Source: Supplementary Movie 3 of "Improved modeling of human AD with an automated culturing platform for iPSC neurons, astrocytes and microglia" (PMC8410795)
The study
The authors build an automated 384-well culture system of human iPSC-derived neurons, primary human astrocytes and iPSC-derived microglia, add synthetic amyloid-β42 (Aβ42) preparations to model Alzheimer's disease, and study how the cells respond.

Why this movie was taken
It follows human iPSC-derived microglia (phase contrast, grey) treated with 5 µM soluble Aβ42 species carrying two labels. HiLyte-555 (red) fluoresces continuously, wherever the Aβ is. pHrodo Green (green) fluoresces only in acidic conditions (about pH 5) inside cells, so it reports internalised Aβ. Single panel, Incucyte live imaging, one image every 30 min for about 7 days; the printed clock runs from day 0, 0:00 to day 7, 3:13. The printed field is 0.58 x 0.43 mm; scale bar 100 µm. The objective is given as 10X in the movie legend but 20X in the methods. The paper does not identify the fine branched texture in the background.

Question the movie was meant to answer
When and where do the red and green Aβ signals appear relative to the microglia and to each other, and how do the cells behave over the week?

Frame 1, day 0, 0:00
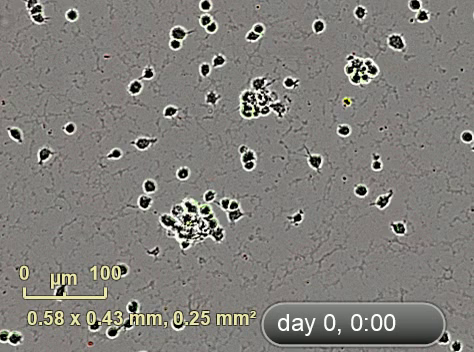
Microglia are the brain's resident phagocytes. In other work they survey their surroundings with motile processes, take up Aβ by receptor-mediated endocytosis, fluid uptake or phagocytosis, and pass it through endosomes that acidify as they mature into lysosomes. Here human iPSC-derived microglia have been given soluble Aβ42, with no neurons or astrocytes mentioned for this movie. The two labels separate location from fate: HiLyte-555 reports Aβ anywhere, whereas pHrodo should brighten only once Aβ reaches an acidic compartment. HiLyte without pHrodo could therefore mean Aβ outside cells or not yet acidified, and both together on a cell would indicate delivery to endolysosomes.

At this first time point the microglia carry almost no Aβ signal. Most are compact and rounded, about 15 µm across, as if loosely attached or recently settled; some extend one or a few short processes, and three sizeable groups have already clumped. HiLyte appears only as scattered specks, probably small Aβ aggregates, because dispersed soluble Aβ would give an even haze rather than specks. Faint pHrodo signal edges the clumps, which could be very early uptake or background from dense cells. One speck away from any cell body carries both signals, perhaps debris, so pHrodo alone does not prove uptake. The fine branched background is unidentified.

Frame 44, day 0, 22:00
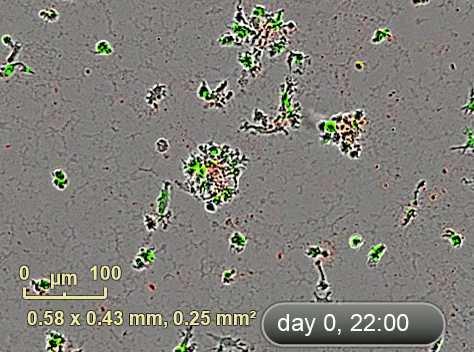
The microglia have attached, become motile and begun internalising Aβ. Many rounded cells had already spread and elongated by 0:30, so attachment is fast, and whole groups then move. The clump that becomes the right-hand cluster travels about 0.1 mm past a fixed speck of debris by 7:30. The upper group sends an arm of cells outward from about 2:00, and this separates by 7:30 as the middle cluster. Cords that bridged neighbouring groups meanwhile part. Later, many lone cells drew back into compact, ragged shapes.

pHrodo is bright in one or two cells by 1:30, then spreads to many single and clustered cells by 22:00. Its confinement to cell bodies fits Aβ accumulating in acidic endolysosomes faster than it is cleared. Uptake or acidification is uneven, since some neighbours remain dark.

HiLyte builds up later, faintly from about 11:00 and clearly by 14:30, mainly inside the clusters, while the brightest pHrodo often lies in cells around it. HiLyte-rich cores could be extracellular Aβ being gathered or compacted, or Aβ in non-acidic compartments; these images cannot separate the two. Many pHrodo-positive cells show little HiLyte, perhaps because of display thresholds or unequal labelling, so low HiLyte does not mean no Aβ.

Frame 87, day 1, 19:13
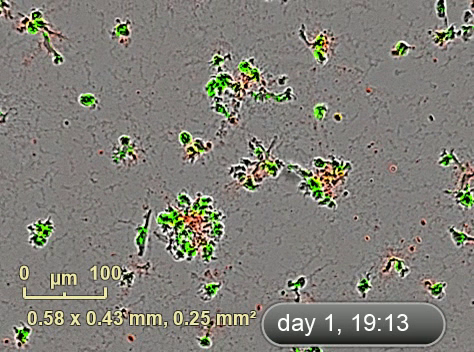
The microglial clusters are settling into rosettes: a HiLyte-rich centre ringed by pHrodo-bright cells, clearest in the largest one, where the core strengthens through the interval. Measured against a fixed speck of debris, the main clusters barely travel, so the shared shift is field drift, while their edges keep remodelling. A cord from the middle cluster touches the largest around 0:43 to 1:13, and again near 5:13 and 10:13, but each contact is gone within about half an hour. A pHrodo-positive cell at the edge of the right-hand cluster moves off after 4:13, settles about 55 µm away by 6:43 and stays there to 19:13. By then cells extend from the right-hand cluster toward the middle one.

The area of pHrodo signal roughly doubles before levelling near the end, as more edge cells and lone cells brighten, so delivery to acidic compartments outpaces degradation or dye loss for most of this time. The weakly pHrodo-positive core argues against most of its Aβ being in acidified endolysosomes. In other work microglia surround and compact amyloid, and that may be happening here, though dying cells or non-acidic stores remain possible. HiLyte also fringes several small cells, perhaps as surface-bound or deposited Aβ, while overlap with pHrodo in one small group fits internalised Aβ.

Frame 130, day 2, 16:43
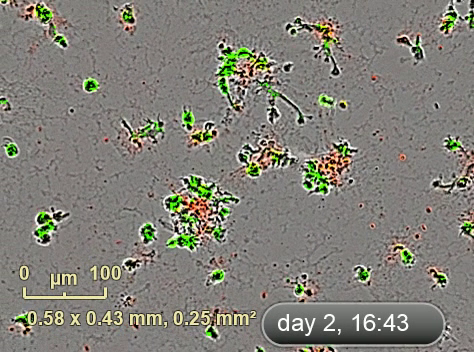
The microglia remain anchored around Aβ-rich centres while reaching out and retracting, so these rosettes are held in place but not static. The upper cluster swings an edge cell or process outward, then toward the middle cluster by 13:13, and at 16:43 holds a thin, bulb-tipped extension. The middle cluster's own processes had reached back around 2:13, then shortened. This is probably actin- and microtubule-driven probing, and no lasting merger follows. The elongated cell beside the largest rosette becomes compact.

HiLyte centres become more exposed, especially in the right-hand cluster, whose mixed HiLyte/pHrodo interior at 22:43 is mostly HiLyte by 16:43 as its pHrodo-bright cells gather on one side. Cells redistributing around extracellular Aβ fits best, though loss of acidity or pHrodo is possible. HiLyte patches beside small cells stay put as those cells change shape, favouring substrate-bound deposits.

The two labels now part company: the area of HiLyte signal grows by roughly a third while pHrodo stays level. Delivery to acidic compartments and its loss are therefore nearer balance while HiLyte-rich material goes on accumulating, although cells moving off a deposit also uncover HiLyte that was already there.

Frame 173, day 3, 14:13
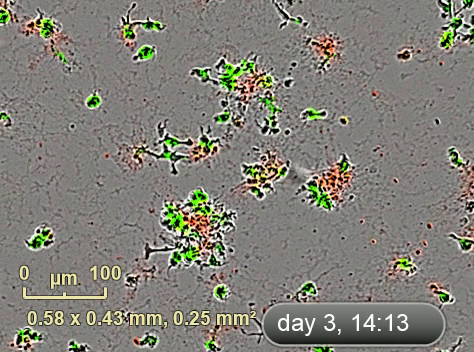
The microglia are now exchanging between Aβ deposits, which outlast the cells that occupy them. The clearest case is the deposit left of the small central group: its pHrodo-positive occupant stretches far out by 3:13, pulls back by 7:13, and by 14:13 branched pHrodo-positive cells span the gap to that group, leaving the HiLyte patch largely uncovered. The patch near the upper right likewise loses most of its cells between 10:43 and 14:13, yet its HiLyte stays. This strengthens the case for extracellular, substrate-bound Aβ, though remnants of dead cells could contribute. The departing cells probably carry internalised Aβ with them.

Recruitment continues too: a lone pHrodo-positive cell beside the largest rosette reaches its edge by 23:43. The upper cluster's extension shortens, swings and branches, and the middle cluster sends out thin processes at 20:13 and 7:13, each soon withdrawn, consistent with probing. The right-hand core stays HiLyte-rich with pHrodo cells at one edge, so this segregation is stable. pHrodo shows no clear overall rise.

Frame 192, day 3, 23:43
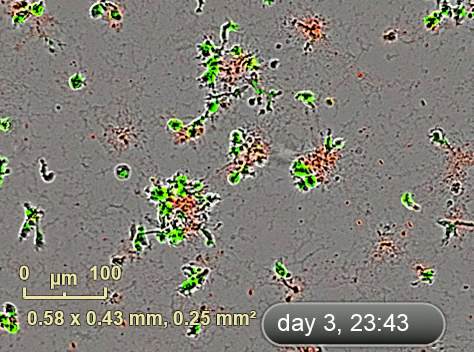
The microglia are moving their internalised Aβ between deposits, and one transfer can now be followed to its end. A pHrodo-positive cell leaving the left deposit sends a long process to the largest rosette by 15:43, still spans the gap at 17:13, sits at the rosette's edge by 19:13 and has blended into it by 20:43. This looks like leading-process migration, perhaps guided by contact or secreted cues. The deposit it left stays HiLyte-positive and bare to 23:43. The lower-right deposit loses its pHrodo-bright occupant too: the cell stretches by 20:43 and is clear of it by 23:43. Both departures strengthen the case for extracellular Aβ that cells visit but do not quickly remove.

Other contacts are brief. A cell bridges the upper and middle clusters at 19:13, and another process touches a lone cell at 22:13; both links are gone by the next views. A chain joining the upper cluster to the small central group at 23:43 may or may not last. Some edge cells on the right-hand core round up, possibly retracting; death is not evident.

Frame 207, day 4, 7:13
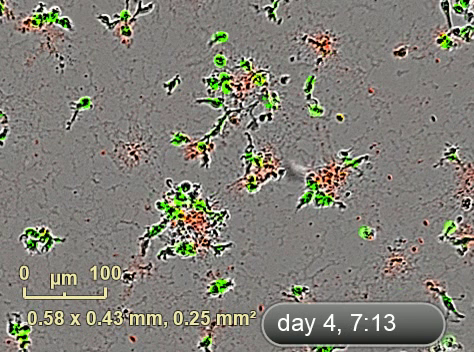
The microglia keep a semi-stable network between some deposits while still patrolling, and frame-to-frame movement and shape change begin to rise. The chain joining the upper cluster to the small central group largely persists for more than seven hours, though it looks interrupted at 6:13, so it outlasts the earlier brief bridges. The middle cluster instead probes: it sends a long process toward a lone pHrodo-positive cell at 3:13, withdraws it by 6:13, then reaches toward the upper cluster at 7:13.

A round, stationary, weakly pHrodo-positive cell near the largest rosette is touched by a rosette process at 5:43 and again at 6:43, and by 7:13 the process has drawn back and the round cell is gone. Capture, perhaps of a dying cell, is the likeliest reading, but engulfment is not shown and it may have moved away itself. Edge cells of the right-hand core stretch out again, favouring retraction over death there.

The left deposit stays HiLyte-positive and bare. The lower-right deposit is bare for most of the interval: cells pass close by, including a very thin, elongated one at 2:13, and a pHrodo-positive cell sits on it at 6:13 but has left by 7:13. Contact alone does not ensure settlement. pHrodo shows no clear overall rise.

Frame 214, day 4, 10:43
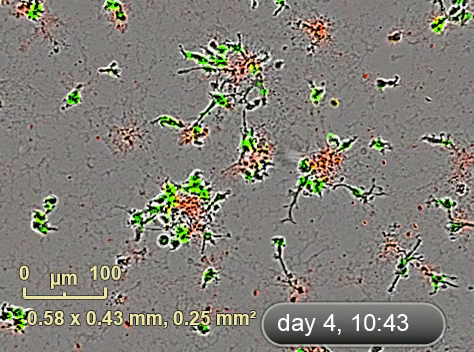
The microglia have turned a probe into a lasting contact. The middle cluster's process, still short of the upper cluster at 7:13, meets it by 7:43 and remains a thin, straight link through 10:43. Its straightness suggests tension, probably borne by the cytoskeleton and adhesion at both ends. With the older chain still present, cells now connect three deposits, though nothing here shows Aβ passing along the links.

Contact alone does not guarantee stability: the right-hand core's thin process to a lone pHrodo-positive cell at 9:43 is gone by 10:13. That core's edge cells then send out long processes, and by 10:43 one branched, pHrodo-positive cell is stretched well away, attached by a thin strand and possibly departing.

Cells revisit the lower-right deposit, with a branched pHrodo-positive cell at its edge by 10:43, so it can still attract contact; whether that cell will settle is unclear. The left deposit stays bare and HiLyte-positive. pHrodo again redistributes with the cells without clearly rising overall.

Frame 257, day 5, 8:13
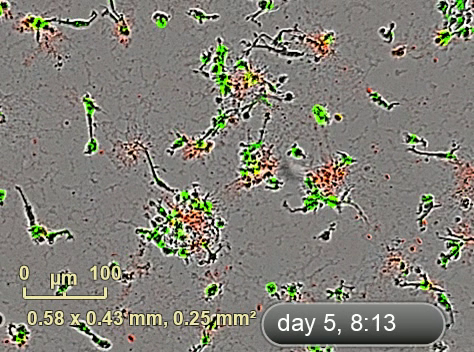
The microglia become longer and more restless as they reconnect with Aβ deposits. Lone cells now typically measure about 36 µm, against about 27 µm around the end of day 3. By 21:13 a process from the largest rosette reaches the bare left deposit as a lone pHrodo-positive cell extends from the opposite side. The two appear to meet at 4:13; the lone cell pulls back by 4:43, while the rosette's slender cell still spans the gap at 8:13. Long cells also revisit the upper-right patch.

A cell probably dies on the lower-right deposit. A long pHrodo-positive cell lies across it at 15:43 and breaks into beads by 16:43, leaving fixed fragments that shrink and lose pHrodo by 2:13. HiLyte was there beforehand, so these remnants add to the deposit rather than explain it. No death marker confirms this.

The middle-to-upper link is doubled by 16:43. The original strand parts by about 2:43, but the second keeps its tip on the same spot beside the upper cluster to 8:13, so one attachment fails while the other holds. A middle-to-right-hand bridge at 17:43 is gone by 19:13, whereas the chain to the small central group persists. pHrodo shows no clear overall rise.

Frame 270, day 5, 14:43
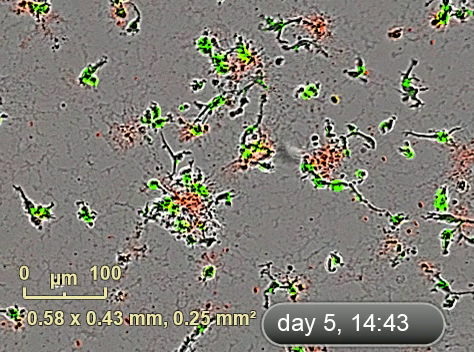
The microglia now separate into stable anchors and fast patrollers. The middle cluster's bulb-tipped stalk holds its tip at one spot beside the upper cluster from 8:13 to 14:43, so it is probably still attached there. A lone branched cell meets the tip at 11:13, then leaves.

At the left deposit a contact ends in breakage. The largest rosette's slender cell shortens and branches by 11:13 and re-extends by 12:43, but at 13:13 its far part is a row of beads. The fragments stay fixed at the deposit's edge, at first weakly pHrodo-positive, while new processes grow from the rosette by 14:43. This could be death of that cell or the severing of its leading part; no death marker decides. At 14:43 a pHrodo-positive group gathers at the same edge: one cell had left the small central group by 14:13 and another approached from farther out. The fragments, as well as Aβ, may attract them.

The right-hand core keeps a long extension toward the lower-right deposit, and by 14:43 it ends near a pHrodo-positive cell beside it. The upper-right patch is nearly bare at 11:13 and revisited by 14:43. HiLyte persists at these sites and pHrodo shows no clear overall rise, so the visits bring no obvious clearance.

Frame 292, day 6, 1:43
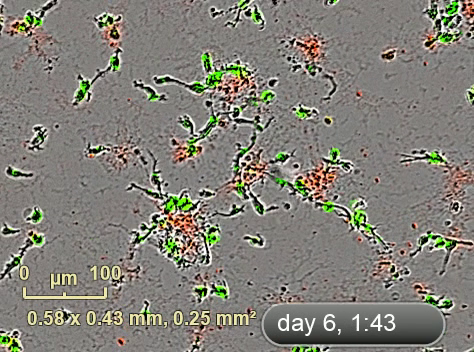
The microglia are rearranging around the middle deposit, turning a compact cell group into a hub of outward contacts. Through 20:13 pHrodo-positive cells still sit over it; by 21:13 some stretch outward, and at 23:43 a pHrodo-positive group points toward the largest rosette. By 1:43 elongated cells splay away and the HiLyte core lies more exposed. Migration probably explains this, as in other deposits, though lost acidity could contribute.

From the opposite side, a pHrodo-positive cell of the right-hand core reaches the middle deposit by about 22:43 and still spans most of the gap at 1:43. From about 17:43 branched cells lie across the middle cluster's long-held stalk and join it more broadly to the upper cluster.

At the left deposit pHrodo-positive cells lie over the edge where fragments were left, from 15:43 to 18:13, which is compatible with their feeding on that debris, though engulfment is not resolved. The group proved transient: by 23:43 mainly slender processes remain. The right-hand core's extension toward the lower-right deposit varies in length but carries a pHrodo-bright cell by 1:43. HiLyte still persists at these sites, with no clear overall pHrodo rise.

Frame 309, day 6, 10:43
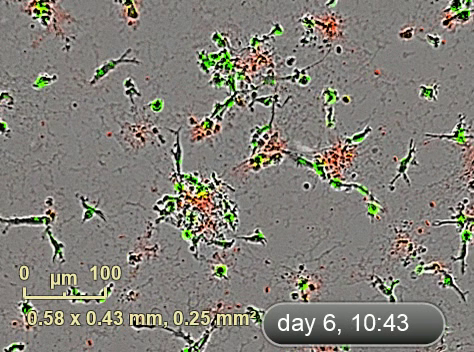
The microglia at the middle deposit pull back toward their Aβ core, so the outward splay at 1:43 was a brief excursion, not conversion into a lasting hub. Most of its extensions toward the largest rosette shorten or disappear by 4:43, and pHrodo-positive cells again sit against the HiLyte core. Two links survive. The bridge to the right-hand core holds throughout; the connection to the upper cluster thins by 10:43 to a straight strand as its pHrodo-positive cell body lies back near the deposit, suggesting tension between adhesions.

Elsewhere probing continues. The upper cluster sends a chain of cells more than 100 µm outward at 5:43 and withdraws it by 7:43. The largest rosette sends long processes from the side facing away from the left deposit between 4:43 and 9:13 and mostly withdraws them, while keeping an extension toward the left deposit, where a pHrodo-positive cell appears at 6:13 and is gone by 7:43. The right-hand core's extension ends well short of the lower-right deposit by 10:43.

In the upper cluster, pHrodo-positive cells collect on one side, exposing HiLyte-rich Aβ opposite. Redistribution probably explains this, since pHrodo there is little changed. In the largest rosette, by contrast, pHrodo now covers about half the area it did at its day 3 peak, while its HiLyte core has not shrunk. Cells there may have left, died, degraded the label or lost acidity.

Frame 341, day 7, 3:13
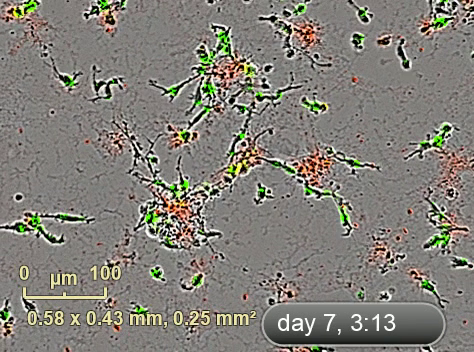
The microglia end the week as a wider network, probably under tension, around persistent Aβ deposits, with less pHrodo signal than before. The largest rosette builds a new link to the middle deposit: processes reach toward it by 13:13, a pHrodo-positive cell lies between them at 16:13, and slender strands span the gap at 19:13 and 21:43. The link is less continuous at 0:43, but a thicker cord of cells joins the sites by 3:13. Repeated probing probably creates adhesions that later cells reuse. With the upper and right-hand links still present, four large deposits are now connected, although Aβ transfer is not shown.

The area of pHrodo signal ends about a quarter below its day 5 level, most clearly in the largest rosette and right-hand core, while HiLyte stays level. The upper cluster keeps most of its pHrodo, which argues against bleaching or focus as the whole cause. Degraded or dispersed label, lost acidity, cell departure or death could each contribute, so net uptake may have fallen behind loss. At the middle deposit pHrodo still overlaps HiLyte along one edge, as internalised Aβ or as cells overlying it.

Cells revisit the left deposit repeatedly and the lower-right one briefly, at 19:13 and 21:43; both retain HiLyte. Uptake and acidification are evident this week, complete clearance is not.

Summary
Microglia take up soluble Aβ and deliver it to acidic compartments, while HiLyte-labelled Aβ also builds up in deposits that they crowd around, leave and revisit. At day 0, 0:00 the cells are mostly rounded, with three clumps and almost no Aβ signal. They spread within 30 min; one clump then migrates about 0.1 mm and another splits. pHrodo is bright in one or two cells by 1:30 and in many by 22:00; HiLyte builds up in the clusters from about 11:00. By day 1, 19:13 the largest cluster is a rosette, a HiLyte-rich core ringed by pHrodo-positive cells. pHrodo then levels off until day 5, while HiLyte keeps growing to about day 4 and little afterwards. On day 3 cells leave some deposits, and one pHrodo-positive cell moves from the left deposit into the largest rosette between 15:43 and 20:43. The abandoned HiLyte remains. From day 4 lone cells lengthen and movement quickens, and processes link deposits, some briefly and others for many hours. Cells or processes break up on two deposits (day 4, 16:43; day 5, 13:13). By day 7, 3:13 cells connect four large deposits, pHrodo is about a quarter below its day 5 level, and HiLyte persists.

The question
The movie answers this partly. Timing and cell behaviour are clear: pHrodo appears first, in cell bodies (day 0, 1:30 to 22:00), and HiLyte accumulates later, mainly in cluster centres and in patches beside small cells. The two labels overlap in places, but the large cores are mostly HiLyte, with pHrodo in surrounding cells (day 2, 16:43). Over the week the microglia cluster, probe, migrate and form changing links (day 4, 7:13; day 7, 3:13). HiLyte left where cells have departed (left deposit, day 4, 7:13) favours extracellular Aβ. In the paper's companion movies, microglia given HiLyte-Aβ alone also build such deposits, whereas blood-derived macrophages mainly hold HiLyte in their cell bodies. The images cannot exclude cell remnants or non-acidic stores, and display thresholds limit judgements about which signal truly came first.

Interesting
Bare deposits keep their HiLyte and a radiating fringe (left and lower-right deposits, day 4, 7:13). Microglia may build Aβ into material they cannot readily digest. In mice, depleting microglia early reduces plaque number and depleting them late reduces compaction, and uptake into acidic compartments followed by release has been proposed (PMC11621353). pHrodo before HiLyte cores fits that order, but release is not seen and the mechanism is a guess. Amyloid dyes, membrane and death markers, and cell-free or uptake-blocked wells would test it.

Cells carrying pHrodo signal move between deposits, and some apparently fragment there. They could spread Aβ or merely carry it in lysosomes. I am confident of the one followed transfer and fairly confident of the break-up, but unsure that any Aβ is released. HiLyte was present before the fragments, so they do not explain those deposits. Mixing microglia loaded with differently labelled Aβ, then tracking single cells with a death dye, would show whether label is deposited or exchanged.

Links often form again between the same sites, and the middle cluster's second strand kept its tip at one spot for about a day (day 4, 16:43 to day 5, about 18:13). Adhesion tracks or attractants from deposits could guide this. Recurrence is clear, guidance only moderately likely. Comparing revisits with randomised tracks, blocking integrins or chemokine receptors, and cutting links to measure recoil would help.

